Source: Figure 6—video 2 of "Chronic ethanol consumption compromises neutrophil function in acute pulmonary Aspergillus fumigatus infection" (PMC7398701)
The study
The authors give male C57BL/6J mice ethanol in their drinking water for 12 weeks (5% in week one, 10% in week two, then 20% for 10 weeks; controls drink water) and test how this affects neutrophils and the response to lung infection with the fungus Aspergillus fumigatus.

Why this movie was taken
It is one of four intravital recordings (control or ethanol mice, each with vehicle or LPS). This one is an ethanol-treated mouse given an intrascrotal injection of vehicle (saline), with no LPS and no fungal infection. Two hours later the cremaster muscle was exposed and superfused with warm PBS, and post-capillary venules were recorded (20x objective, 10x eyepiece). Single greyscale panel without printed labels, clock or scale bar. The paper names no dye or marker, so what the bright signal reports is unsure. Frame interval and duration are not stated. The authors call leukocytes adherent if stationary on the venule wall for at least 30 s, and rolling if slower than the erythrocytes.

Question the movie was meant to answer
How do leukocytes behave in the venules of an ethanol-treated mouse without LPS, and do any roll or adhere?

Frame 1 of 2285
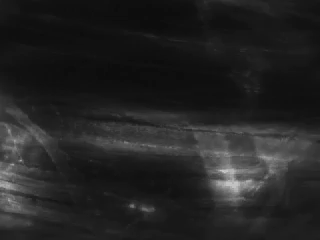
The cremaster is a thin sheet of striated muscle fed by a microcirculation whose post-capillary venules are the main exit points for leukocytes. Red cells stream through the lumen, while leukocytes are pushed toward the wall. There, endothelial P- and E-selectin can catch their glycan ligands and let them roll; chemokine signals then activate leukocyte integrins, such as LFA-1 and Mac-1, to bind ICAM-1 and arrest the cell. Cremaster surgery alone is known to bring P-selectin to the endothelial surface, so some rolling can occur without LPS. This saline-injected mouse therefore tests whether 12 weeks of ethanol by itself has changed that baseline, through either the leukocytes or the endothelium.

At the start, the tissue shows muscle fibres as roughly parallel streaks, and a long band bounded by a dark line on one side and a brighter, grainy line on the other runs nearly along them. This band is probably the venule, though a shorter, wider structure crossing or joining it near one end could also be a vessel. I can make out no convincing rounded leukocyte against a wall. With unknown contrast and one still frame, flow, rolling and the 30-second adhesion criterion cannot yet be judged.

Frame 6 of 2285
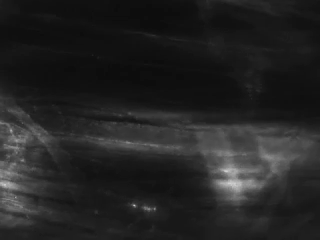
The vessel and muscle have not visibly changed over these five frames, and I can still pick out no leukocyte rolling or held on the venule wall. The probable venule keeps its course and width, and its interior stays an even grey. That would fit red cells passing too fast to be resolved one by one, but it does not prove flow. A slowly rolling leukocyte should stand out as a discrete body beside the wall in successive frames, and none does.

The dark line along one wall has softened toward the wider structure, which more likely reflects a slight change in focus or image quality than a change in the endothelium. The small bright spots in the muscle stay put, but they lie outside the probable venule, so they cannot be counted as adherent leukocytes. So short a stretch says little about the ethanol baseline, because rolling cells can be infrequent and adhesion needs 30 s of observation.

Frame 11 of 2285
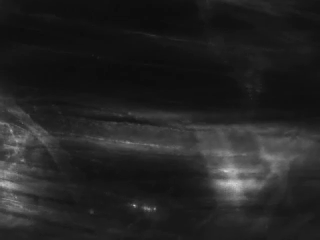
The venule I identified still shows no leukocyte rolling or held on its wall, but one dim, rounded body in the darker tissue beside it has shifted a short way, roughly parallel to the muscle fibres. The brighter cluster next to it kept its place, so movement of the whole muscle does not explain the shift. The body could be a leukocyte travelling slowly in a vessel that I had taken for muscle, either a capillary or a larger venule with a dark lumen. If so, selectin bonds could be slowing it, but a tight capillary fit or slow flow would look the same. Two positions cannot establish rolling, and a faint out-of-focus particle remains possible.

This makes my choice of venule less certain, and with it my reason for excluding the fixed bright spots as adherent cells. They remain candidates only, since no vessel wall is visible there and 30 s of arrest has not been shown.

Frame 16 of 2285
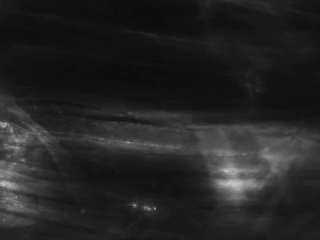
The dim body is probably a leukocyte travelling slowly in a vessel within the darker tissue, because it has moved farther from the bright cluster, still roughly along the muscle fibres. The whole muscle shifted slightly and returned, perhaps with breathing or a small contraction, but the cluster ends where it began while the body does not. The body's displacement is therefore real, which strengthens the idea of a vessel there, although no wall is visible and a particle carried by the superfusing PBS remains possible.

The body advances unevenly, with most of its movement early and little at the end. Rolling leukocytes move in such steps as selectin bonds form and break, but a tight capillary fit, variable flow or repeated video frames could look the same. Its slowing is too brief to count as adhesion.

The pale band itself still holds no clear leukocyte, but its line may already carry some: a faint body is edging away along that line beyond the wider structure, and a brighter one has just appeared where the line enters the field at the other end. The cluster stays a candidate for arrested cells.

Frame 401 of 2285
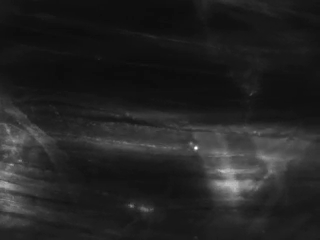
Leukocytes are now rolling along the pale band, which identifies it as a venule. Since frame 16 a bright pair has come in from the far end of the field along the line of the grainy wall. A third cell appeared on that wall ahead of them and rolled on past the wider structure, so the venule continues there. The pair's leader disappeared from the wall within about four frames near frame 315, probably released into the flow.

The other cell stayed on, skipped ahead several cell widths within about eight frames near frame 370, and has since slowed to a creep where the band meets the wider structure. A dimmer companion advances faster behind it, narrowing the gap, which tissue motion cannot explain. Skips, slowing and unequal travel fit selectin bonds forming and breaking at different rates on each cell. Surgery-induced P-selectin could be enough to cause this, so it cannot yet be credited to ethanol. The near-stop is too brief to call adhesion.

In the darker tissue, further bodies have followed the first one away from the unmoved cluster, so a capillary there is likely.

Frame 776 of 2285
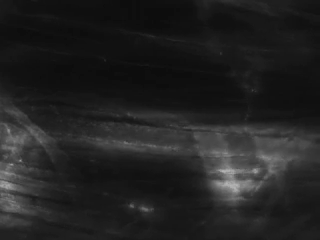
The two leukocytes have rolled on out of view, so neither settled into lasting arrest. The dimmer one overtook its brighter neighbour just after frame 401 and left the field beyond the wider structure near frame 535. The brighter one kept creeping until about frame 480, then sped up and followed, reaching the field edge near frame 640. This is what rolling without enough integrin activation should look like: a cell slowed by selectins keeps moving because chemokine signals never lock it in place. Since then no new cell has rolled along the band's two walls.

A different leukocyte has appeared in the bright tissue beside the venule. It arrived quickly near frame 657, almost stopped, crept toward the venule, and is now picking up speed. A cell delivered that fast was probably carried by blood in a small side vessel, although no wall is visible around it.

The venule keeps its course and width, so there is no sign of dilation. The cluster in the darker tissue keeps its place and outline. Adherent neutrophils often crawl or change shape, so this leans toward fixed tissue, though firm arrest remains possible.

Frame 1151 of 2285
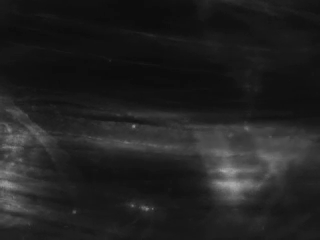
Leukocytes are again rolling along the venule, so wall contact recurs even without LPS. The cell I saw creeping in the bright tissue sped up, joined the venule's line beyond the wider structure near frame 810 and rolled out of view by about 860. This supports a side vessel draining there. Several dim cells then rolled along the same downstream stretch. Near frame 969 a body crossed beside the dark-lined wall as a streak several cell widths long in one frame, probably a freely flowing cell.

Now one leukocyte just inside the dark-lined wall moves steadily toward the wider structure. A dimmer one farther along the same line travels the same way, a little faster in this motion cycle. Both advance less than one cell width per frame, tens of times slower than the streak if that was made in one exposure. That gap supports rolling on selectins, probably P-selectin exposed by surgery. Neither holds still, so there is no arrest here.

In the darker tissue, another body moves away from the fixed cluster, opposite to the venule's cells, as expected for a separate capillary. Traffic comes in bursts with gaps. Ethanol's contribution cannot be judged from this mouse alone.

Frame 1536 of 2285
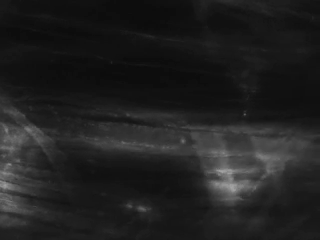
The venule still carries leukocytes, and one has just been caught again where the pale band meets the wider structure. A faint cell farther back on the same line vanished and, within about four frames, a smeared body appeared ten or more cell widths ahead, then slowed to a creep; it is probably the same cell, let go and recaught. Breaking one tether is known to let a rolling neutrophil jump forward (PMC4928115), although this leap is longer and suggests full release. The cell lies inside the band rather than clearly against a wall, so its depth is uncertain. It is slowing, not arrested.

The dark-wall leukocyte from frame 1151 rolled to the edge of the wider structure and was gone between frames 1237 and 1241, released or lost from focus. Its dimmer neighbour has also left, again showing no lasting arrest.

A small bright body in the dark tissue creeps toward the venule along a faint thin track, with a second spot behind it. Such spots have filed down this track through much of the recording, so it is probably a capillary draining into the venule. They are narrower than the rolling leukocytes, so platelets are possible as well as squeezed leukocytes. The cluster remains unmoved.

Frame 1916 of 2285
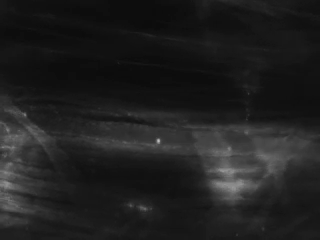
Leukocyte contact with the venule has increased since frame 1536, with several cells in or beside it at once and slowed to different degrees. The frame 1536 cell rolled on past the wider structure and out of view by about 1713. Near frame 1541 a body streaked past along the grainy wall, more than ten cell widths in a single frame, a sharp contrast that again marks the slow cells as rolling.

A bright cell beside the grainy wall now hovers for most of the latest motion cycle, then edges toward the wider structure. Another, ahead of it, travels steadily across that structure. Tissue motion cannot explain the difference, which fits selectin bonds holding one cell more strongly; depth and local flow could also differ.

A full-sized body shot down the capillary within about ten frames near 1890, far faster than the small spots there, and lodged where the track meets the dark-lined wall. The spot was empty before; the body has since moved only with the tissue. Leukocytes are thought to be driven to the wall where narrow vessels widen (PMC2740820). Its stay is still short, so 30 s of adhesion is not shown. A second cell creeps through the side vessel in the bright tissue. The cluster is unmoved, and surgery remains a sufficient explanation.

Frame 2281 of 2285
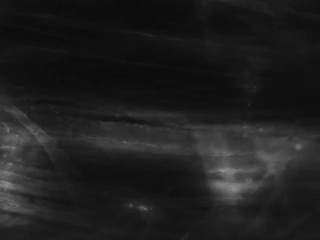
Leukocytes are still rolling in the venule as the recording ends. Two travel nearly side by side past the wider structure; one disappears early in the latest motion cycle, released into flow or lost from focus. Its neighbour has been rolling since about frame 1929, first along the dark-lined wall and then across the wider structure, for some 350 frames without arrest. Both frame 1916 leukocytes near the grainy wall have rolled out of view. The cell creeping through the bright tissue joined the venule near frame 2050 and went downstream, so a side vessel is again the likeliest route.

The body lodged at the capillary mouth did not stay. It faded and broke into smaller spots by about frame 2065, perhaps a cell leaving focus or a clump coming apart. A spot just downstream, beside the dark-lined wall, appeared near frame 1970 and has held for about 24 motion cycles, creeping only one or two cell widths. It is the best candidate for adhesion here, a leukocyte or perhaps a platelet clump.

Overall, this saline-injected mouse shows recurrent rolling but no proven 30-second arrest, because the frame interval is unknown. The unmoved cluster has no visible vessel wall. Testing ethanol's effect needs the water-drinking control.

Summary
Post-capillary venules let leukocytes leave the bloodstream: endothelial selectins slow passing cells, and chemokine-activated integrins can then hold them. Here probable leukocytes rolled along a venule in bursts through most of the recording, always in one direction. A dim one was already leaving beyond the wider structure in frames 5–77. A bright pair and a third cell followed at frames 20–340; one of the pair and a new companion rolled out of view by 535–640. More rolled at 905–1125, 1097–1240, 1517–1713 and 1889–2109, and one rolled for about 350 frames up to 2281. Each crept, sped up or skipped ahead at its own pace. The kymograph's brief crossings near frames 258, 513 and 2030 are such cells rolling past. Small bodies also moved along capillaries, one draining into the venule. Venule course and width stayed steady. The pattern fits transient selectin capture without firm integrin arrest, but no molecule was imaged.

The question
Largely answered for rolling, not for adhesion. Erythrocytes could not be tracked, but bodies streaking along the venule near frames 969 and 1541 covered about 28 and 43 pixels in one frame, against roughly 0.4–0.9 pixels per frame for the slow cells. If each streak was made in one exposure, these cells moved tens of times slower than the flow, as rolling cells do. No 30-second adhesion is proven. The clearest rollers left or kept moving. A spot beside the dark-lined wall held from about frame 1970 to the end, some 24 cycles of tissue motion, creeping slightly; whether that reaches 30 s depends on the unknown frame interval. The fixed cluster (frames 1–2281) keeps the same spacing between its spots throughout and has no visible vessel wall, so it is probably fixed tissue. Surgery alone exposes P-selectin and causes rolling in this muscle (PMC4396399); any effect of ethanol needs measured comparison with the water-drinking control.

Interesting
1. Two cells took the same route through the bright tissue beside the venule, at about frames 657–860 and 1840–2110. Each nearly stopped, crept toward the venule, then sped up and joined its downstream traffic. A side vessel that slows cells explains this better than crawling outside vessels. Confidence is moderate. A plasma tracer with optical sectioning would decide.

2. One small body creeps along a faint line in the muscle through the whole recording, about 25 pixels in 2285 frames, far slower than any rolling cell. It is one body, not several sampled in turn. It could be a cell squeezing through a capillary or crawling. Confidence in the movement is high, in its identity low. A neutrophil label and a vessel tracer would separate these; if it is a trapped neutrophil, measuring cell stiffness in ethanol and control mice could follow.

3. Small spots, narrower than the rolling leukocytes, file slowly down the capillary that drains into the venule, while full-sized bodies shoot through near frames 1840 and 1890. The second lodged at the mouth, then faded and broke into smaller spots. The small ones could be platelets on the capillary wall. Confidence is low. A platelet label, with P-selectin blockade, would test this.

